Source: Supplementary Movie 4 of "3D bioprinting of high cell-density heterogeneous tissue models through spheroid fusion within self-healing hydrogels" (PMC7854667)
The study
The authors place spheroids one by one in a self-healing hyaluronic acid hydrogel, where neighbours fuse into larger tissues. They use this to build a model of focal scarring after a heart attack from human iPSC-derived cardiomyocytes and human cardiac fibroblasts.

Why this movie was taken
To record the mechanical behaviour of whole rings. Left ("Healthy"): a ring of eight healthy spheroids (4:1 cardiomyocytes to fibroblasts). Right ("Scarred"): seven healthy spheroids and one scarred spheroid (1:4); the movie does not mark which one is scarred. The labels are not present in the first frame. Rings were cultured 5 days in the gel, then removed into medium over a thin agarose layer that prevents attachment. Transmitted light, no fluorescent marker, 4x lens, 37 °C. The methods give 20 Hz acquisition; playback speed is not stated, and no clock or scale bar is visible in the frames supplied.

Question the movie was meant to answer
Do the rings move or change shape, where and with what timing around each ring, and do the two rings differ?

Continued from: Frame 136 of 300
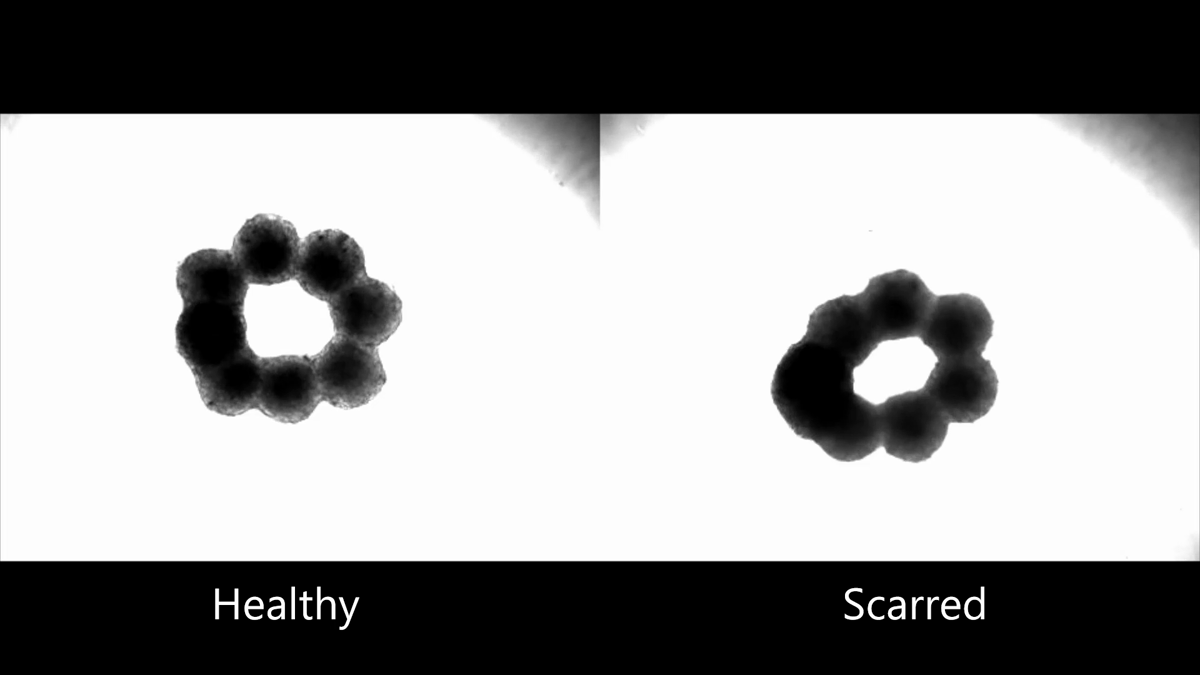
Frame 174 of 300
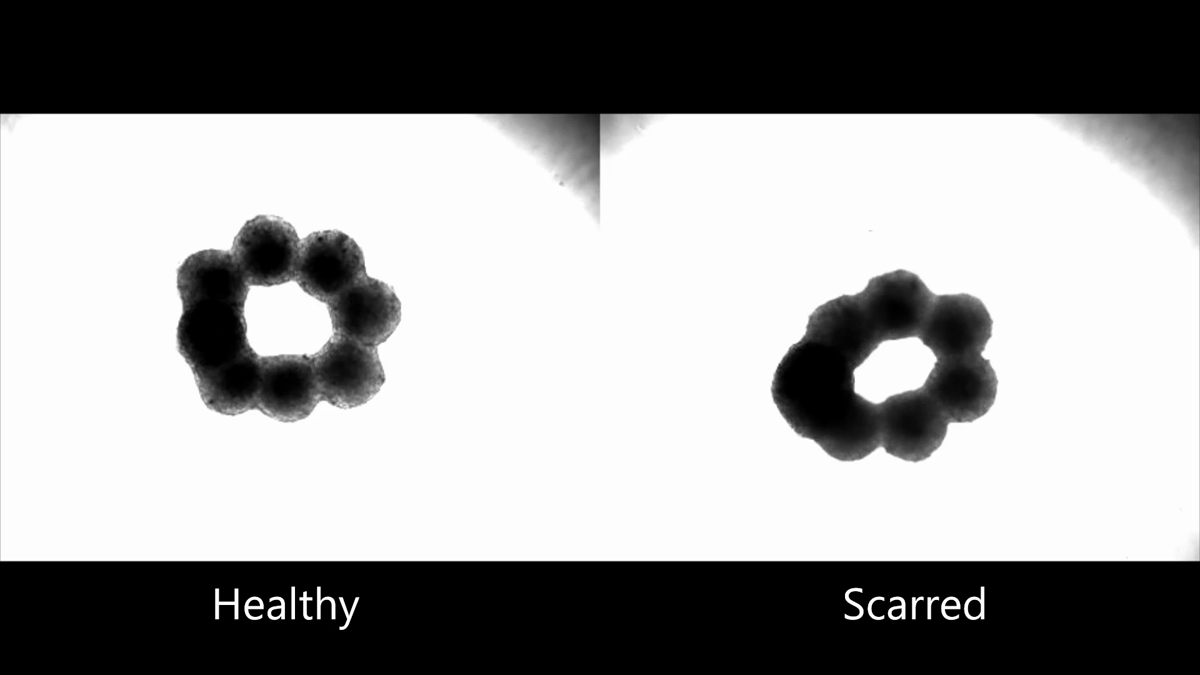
Both rings complete their third beat and rest. The healthy ring holds its outward shape to about frame 138, is halfway back by frame 141 and almost settled by frame 145. The scarred ring peaks at frames 138 to 140, with its hole about 4% larger, and falls back over the next five or so frames. Both then hold their resting shape to frame 174, nearly a second if the recording plays in real time.

The outward phase is clearly systole: it rises within about 0.1 seconds, lasts about a quarter of a second at half height and decays more slowly, while the tighter shape fills most of the cycle. Outward contraction is possible because muscle keeps its volume. The projected tissue area rises slightly during a beat along with the hole, so the tissue probably thins along the viewing axis: cardiomyocytes may shorten through the spheroids' depth, or a slightly buckled ring may flatten. Transmitted light cannot separate these.

With three beats each, the scarred ring contracts visibly, though its outer margins spread less than the healthy ring's.

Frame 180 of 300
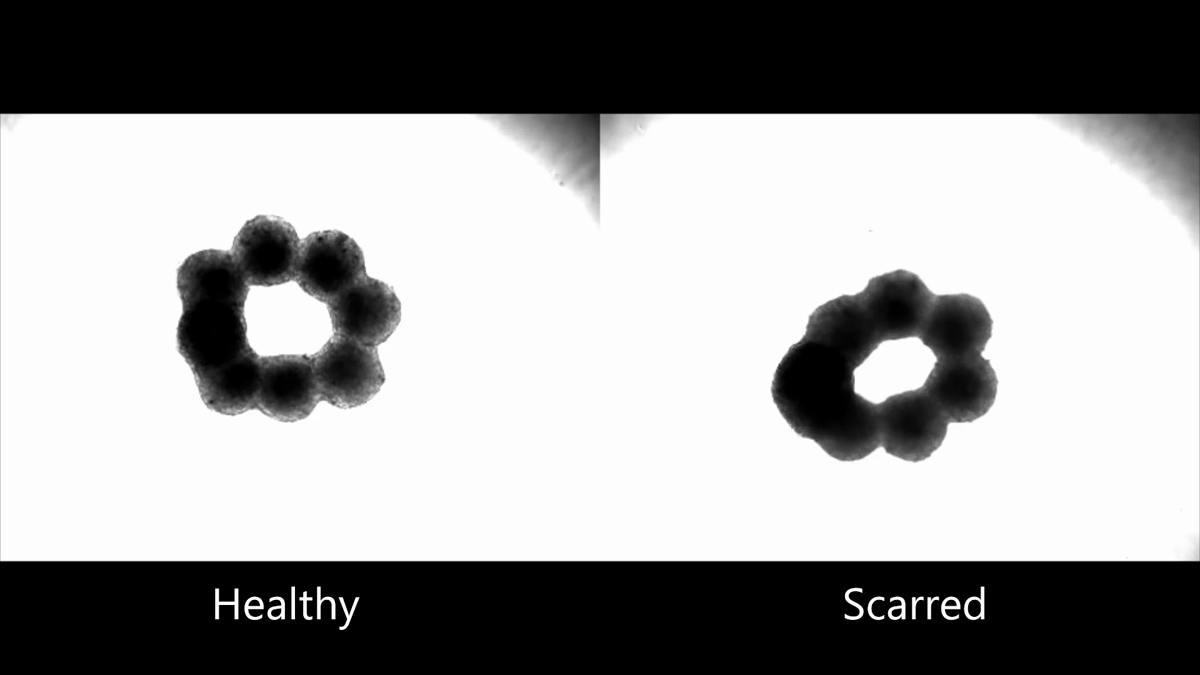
Both rings stay in diastole. The healthy ring's outer spheroids, necks and central hole keep the positions they held at frame 174, and the scarred ring's hole and opaque mass are just as steady. In the cardiomyocytes calcium is probably low and few crossbridges are attached, so passive tension from matrix and fibroblasts sets the shape.

If the healthy ring keeps its spacing of about 48 frames, or 1.6 seconds at 20 Hz in real time, its next beat should begin within a frame or two. The scarred ring has been closing its lag at each beat, so it should now fire at almost the same moment.

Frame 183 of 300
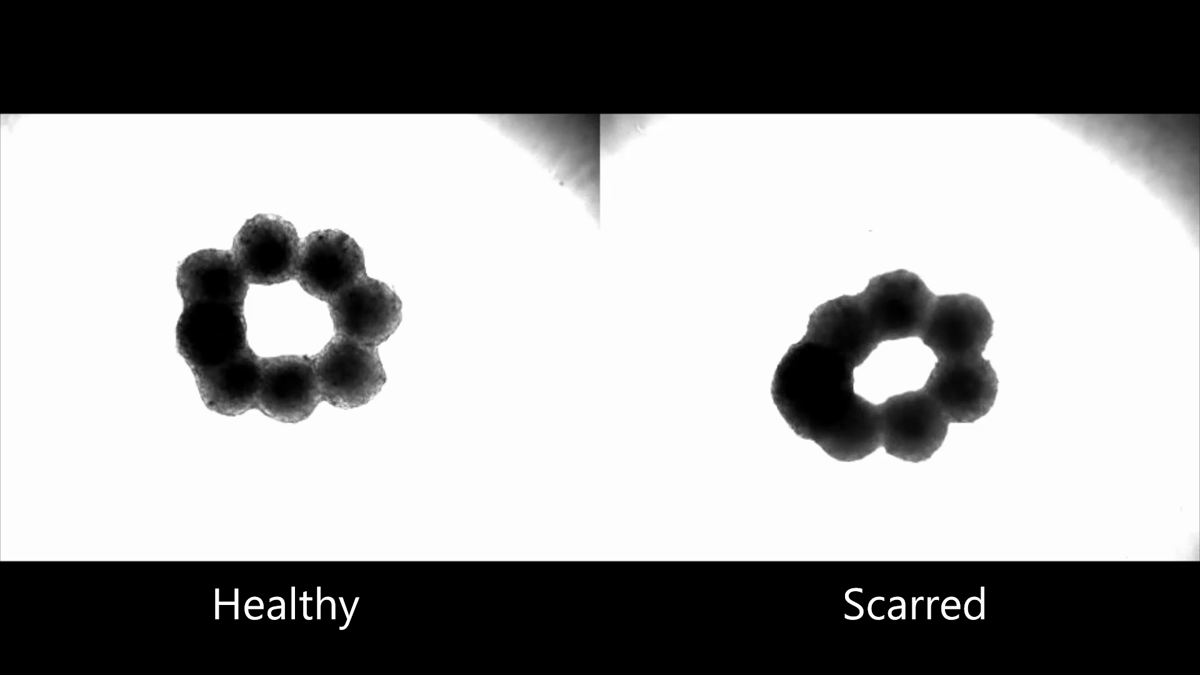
Both rings fire their fourth beat, this time in the same frame. At frame 181 the healthy ring's spheroids begin to move outward at the top, bottom and both sides, and by frame 183 its central hole has opened by more than 4% in area. The scarred ring's hole opens by a little under 4%, with the opaque mass and the opposite side moving outward and its upper arc almost still.

The coincidence is expected from two independent pacemakers with slightly different cycles: the scarred ring trailed by about 0.2 seconds at the first beat and has caught up step by step. It should not be read as coupling between the rings, which are separate tissues. In both, the rise within about 0.1 seconds suits calcium-triggered shortening, with excitation probably crossing the fused necks through gap junctions. Opposite sides of the healthy ring move together at this resolution; mechanical pull could hide a conduction delay of less than about 0.05 seconds.

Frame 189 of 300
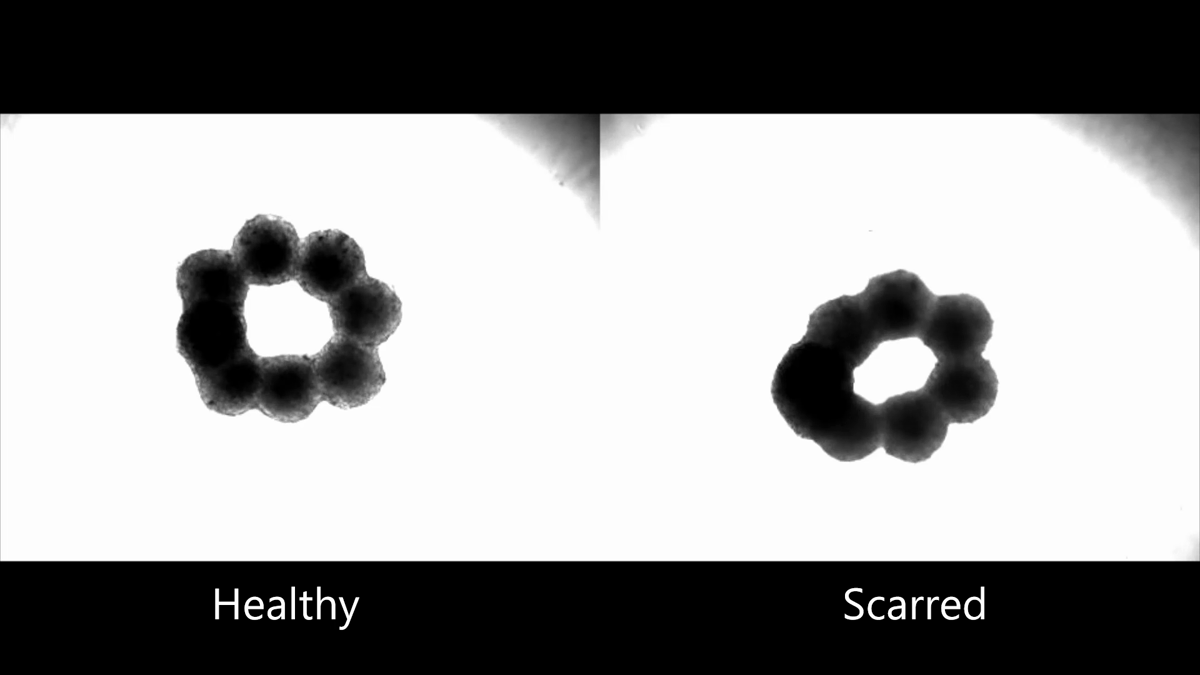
Both rings reach the peak of their fourth beat and are well into relaxation by the end. The healthy ring's central hole is about 5% larger than at rest at frames 184 to 186, and by frame 189 it has lost half of that as the spheroids on all sides move back inward. The scarred ring peaks at the same time, with its hole about 4% larger, and is also close to halfway back by frame 189.

Cardiomyocytes are probably pumping calcium back into the sarcoplasmic reticulum and out of the cell, so crossbridges detach and elastic matrix restores the resting shape. Because the two beats coincide here, they can be compared directly: plateau and fall last about the same in both, roughly a quarter of a second at half height. A single fibroblast-rich unit therefore does not visibly prolong or cut short the twitch of the loop, although it could still lower its size.

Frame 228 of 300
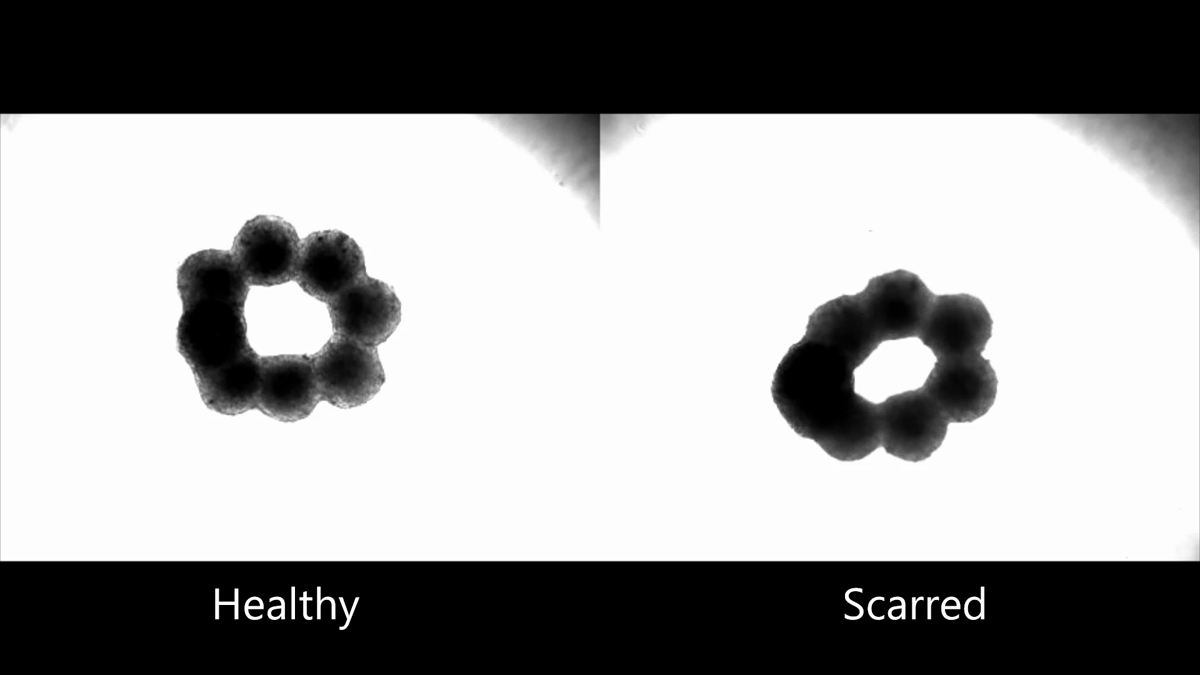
Both rings finish relaxing from their fourth beat and then rest. The last half of the opening of each central hole is lost within about four to six frames, followed by a slow creep that fades over roughly another half second; the outlines then hold through frame 228. The order of brief outward phase and longer tight one repeats in both, which fits diastole: calcium is probably low and elastic matrix sets the shape.

The rest lasts about a second if the recording plays in real time. At their own spacings, the healthy ring is due near frame 230 and the scarred ring slightly earlier, because its cycle has been running a little shorter. Neither ring fires an extra beat in between, so there is no sign of ectopic activity from the fibroblast-rich tissue.

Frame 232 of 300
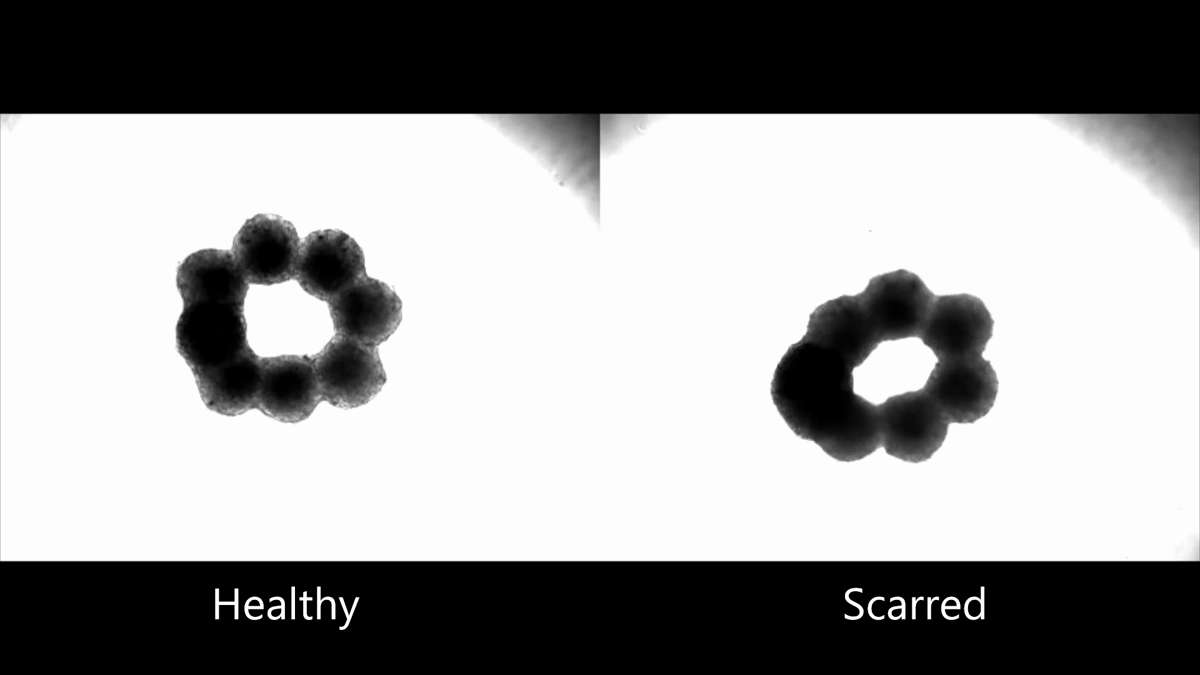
Both rings fire their fifth beat, and the scarred ring now goes first. At frame 229 its central hole has already opened by more than 2% in area, and by frame 232 it is at its peak, just over 4%. The opaque mass and the units on the opposite and lower side swing outward, while the upper neighbour and the spheroid beyond stay almost in place. The healthy ring is still at rest at frame 229; its spheroids move outward from frame 231, and its hole is more than 4% larger by frame 232.

The scarred ring has thus passed from trailing by 0.2 seconds at the first beat to leading slightly. Each ring keeps a regular rhythm of its own, so pacing by cardiomyocytes within each is well supported and a common cause from outside is ruled out. In both, the rise takes about 0.1 seconds. The hole opens together with the outer spread, so the ring widens as a whole instead of its units simply bulging in both directions.

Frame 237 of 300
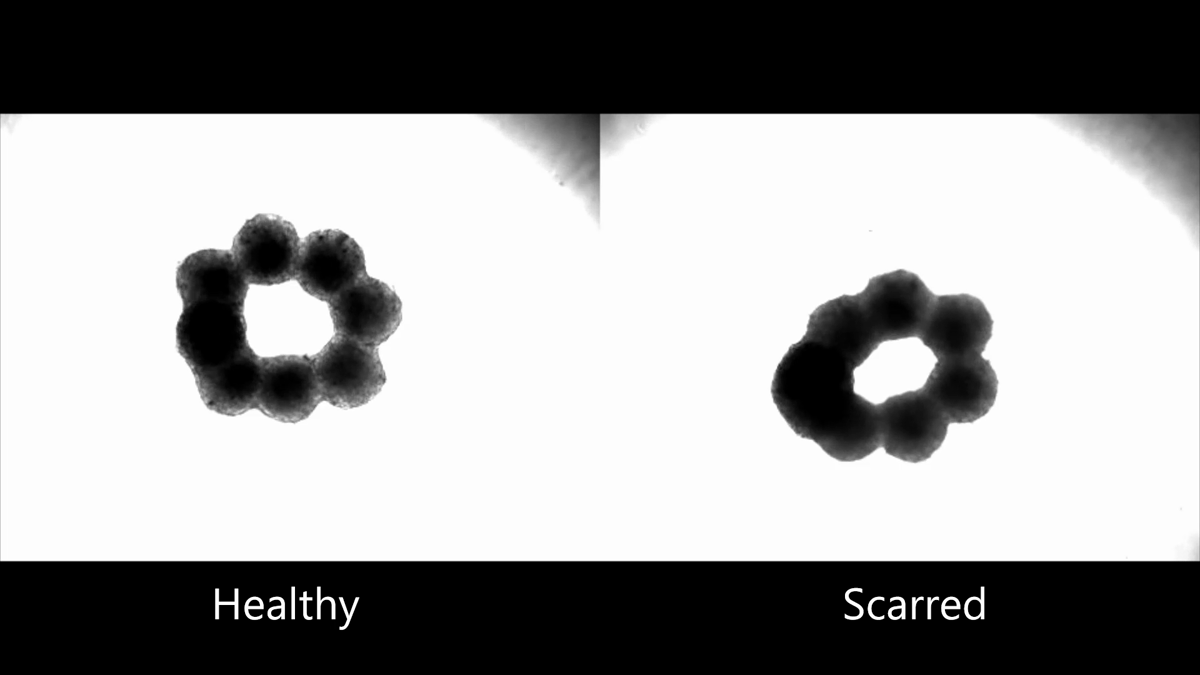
The scarred ring relaxes while the healthy ring is still at the top of its beat. The healthy ring's central hole stays 4.5 to 5% larger through frame 235 and has only started to close by frame 237. The scarred ring, which fired earlier, has lost more than half of its opening by then, and the border between its opaque mass and upper neighbour, clearer at the peak, is fading again.

That border has become clearer at every beat of this ring so far, so it marks a junction that is stretched or deepened each time the muscle on either side shortens. It does not identify the scarred spheroid, since the same happens beside the healthy ring's darkest unit. Calcium is probably being cleared in the scarred ring while crossbridges still hold in the healthy one. Both twitches keep the duration of their earlier beats.

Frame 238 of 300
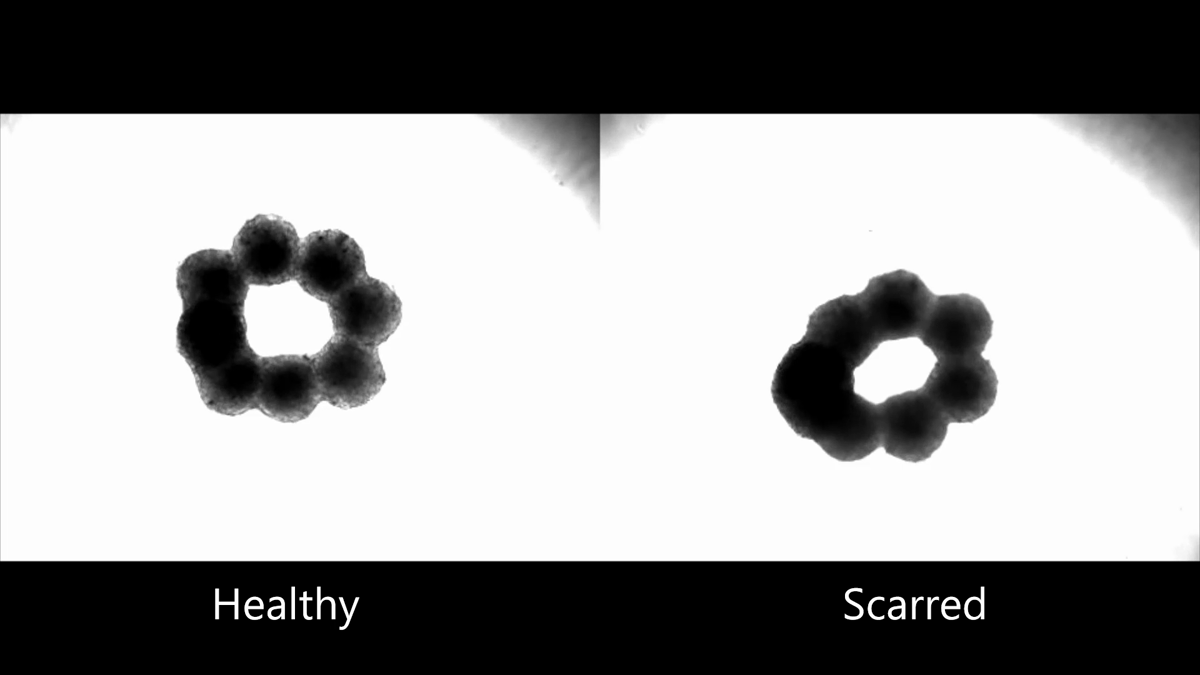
Both rings are relaxing. In this single step the healthy ring's central hole falls from about 4% to a little over 2% above its resting area as its spheroids move back inward, and the scarred ring, further along, drops from about 2% to 1%.

This is the steepest part of the healthy ring's fall: with calcium leaving the cytosol, crossbridges detach faster than new ones form, and stretched matrix and neighbouring tissue restore the shape. The step is one recorded image, 0.05 seconds at 20 Hz, so it cannot show whether one side of either ring relaxes before another.

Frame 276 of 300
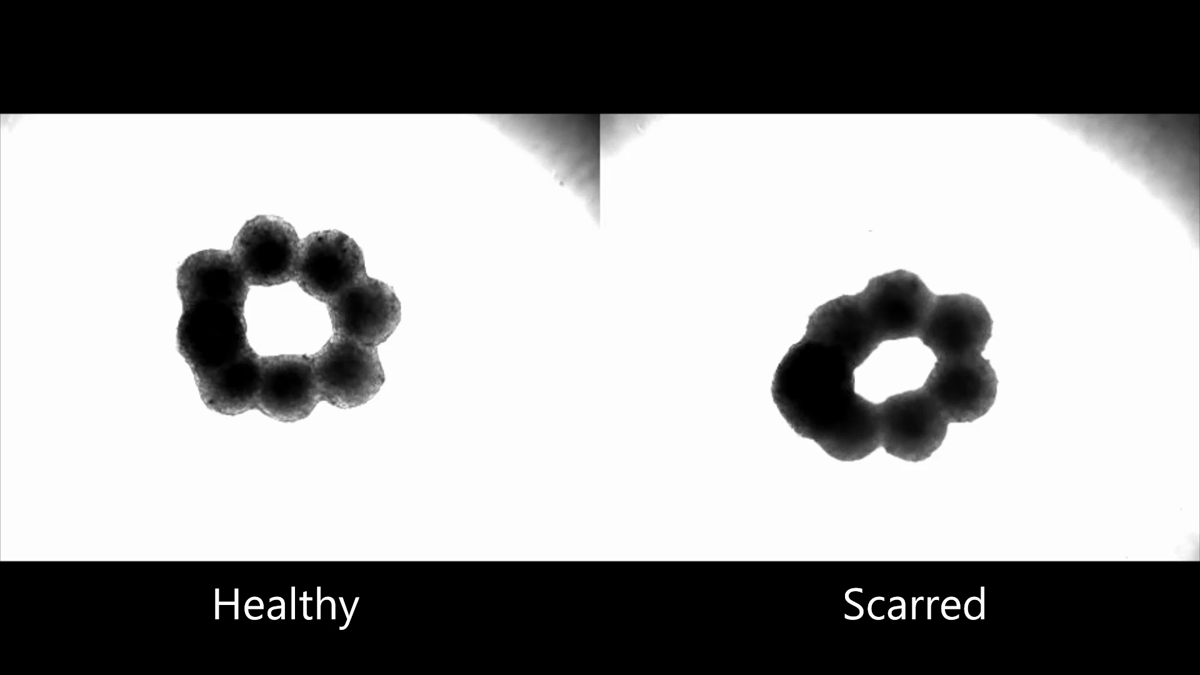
Both rings finish relaxing from their fifth beat and then rest. The healthy ring's central hole is within 1% of its resting area by frame 241 and creeps back to rest over roughly the next half second; the scarred ring, which fired first, is already within 1% by frame 240. After that the necks, holes and margins of both hold still through frame 276, and neither fires an extra beat.

Cardiomyocytes have probably cleared their calcium, leaving passive matrix tension to set the shape until the pacing cells fire again. Each ring returns to nearly the same outline after every beat, so there is no sign of tiring, lasting tightening or plastic stretching over these seconds. On its earlier spacing the scarred ring should fire next, within a frame or two, and the healthy ring a few frames later.

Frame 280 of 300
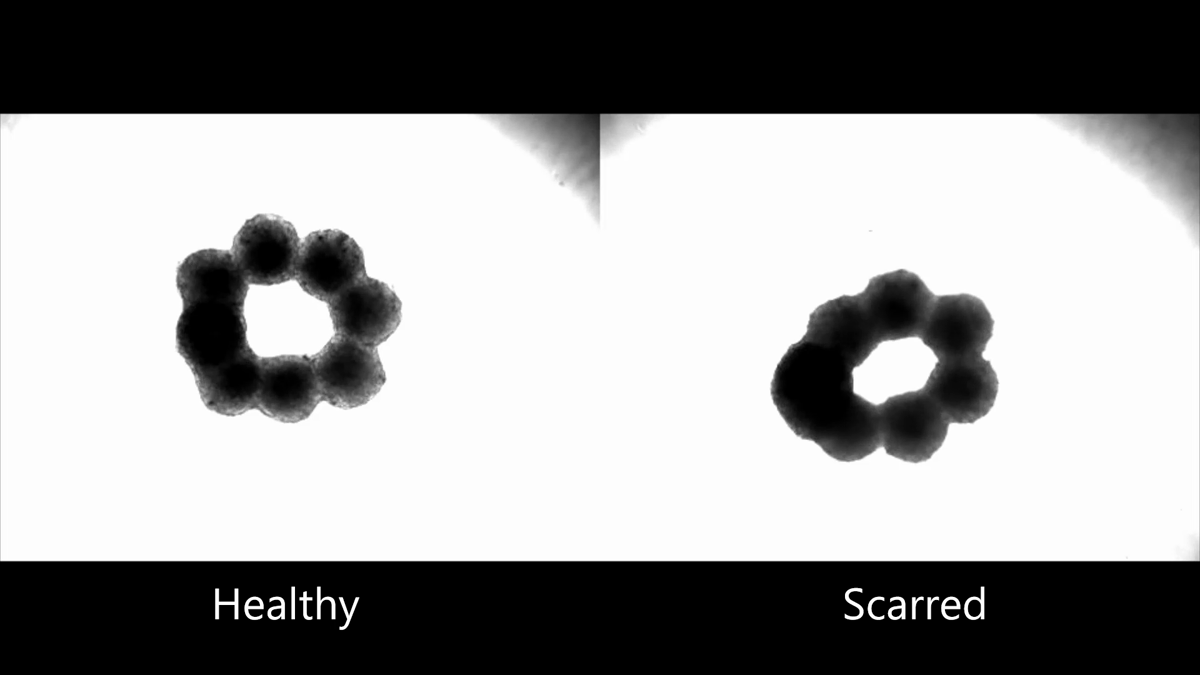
Both rings fire their sixth beat, with the scarred ring leading by about 0.1 seconds. Its central hole opens by 3% in area at frame 277 and is at its peak, just over 4%, by frames 279 to 280. The opaque mass and the opposite and lower side swing outward, the upper arc stays almost still, and the border between the mass and its upper neighbour becomes clearer. The healthy ring has only just begun to move at frame 279; by frame 280 its hole is more than 3% larger, the outer margins are moving outward and the notches beside the darkest spheroid are clearer.

The lead has grown since the previous beat, as expected if the scarred ring's own pacemaker runs slightly faster. A scar with a higher fibroblast fraction might do this, since more cardiac fibroblasts raised the spontaneous rate of engineered human heart tissue (PMC7381987), but two rings can differ by this little for many reasons.

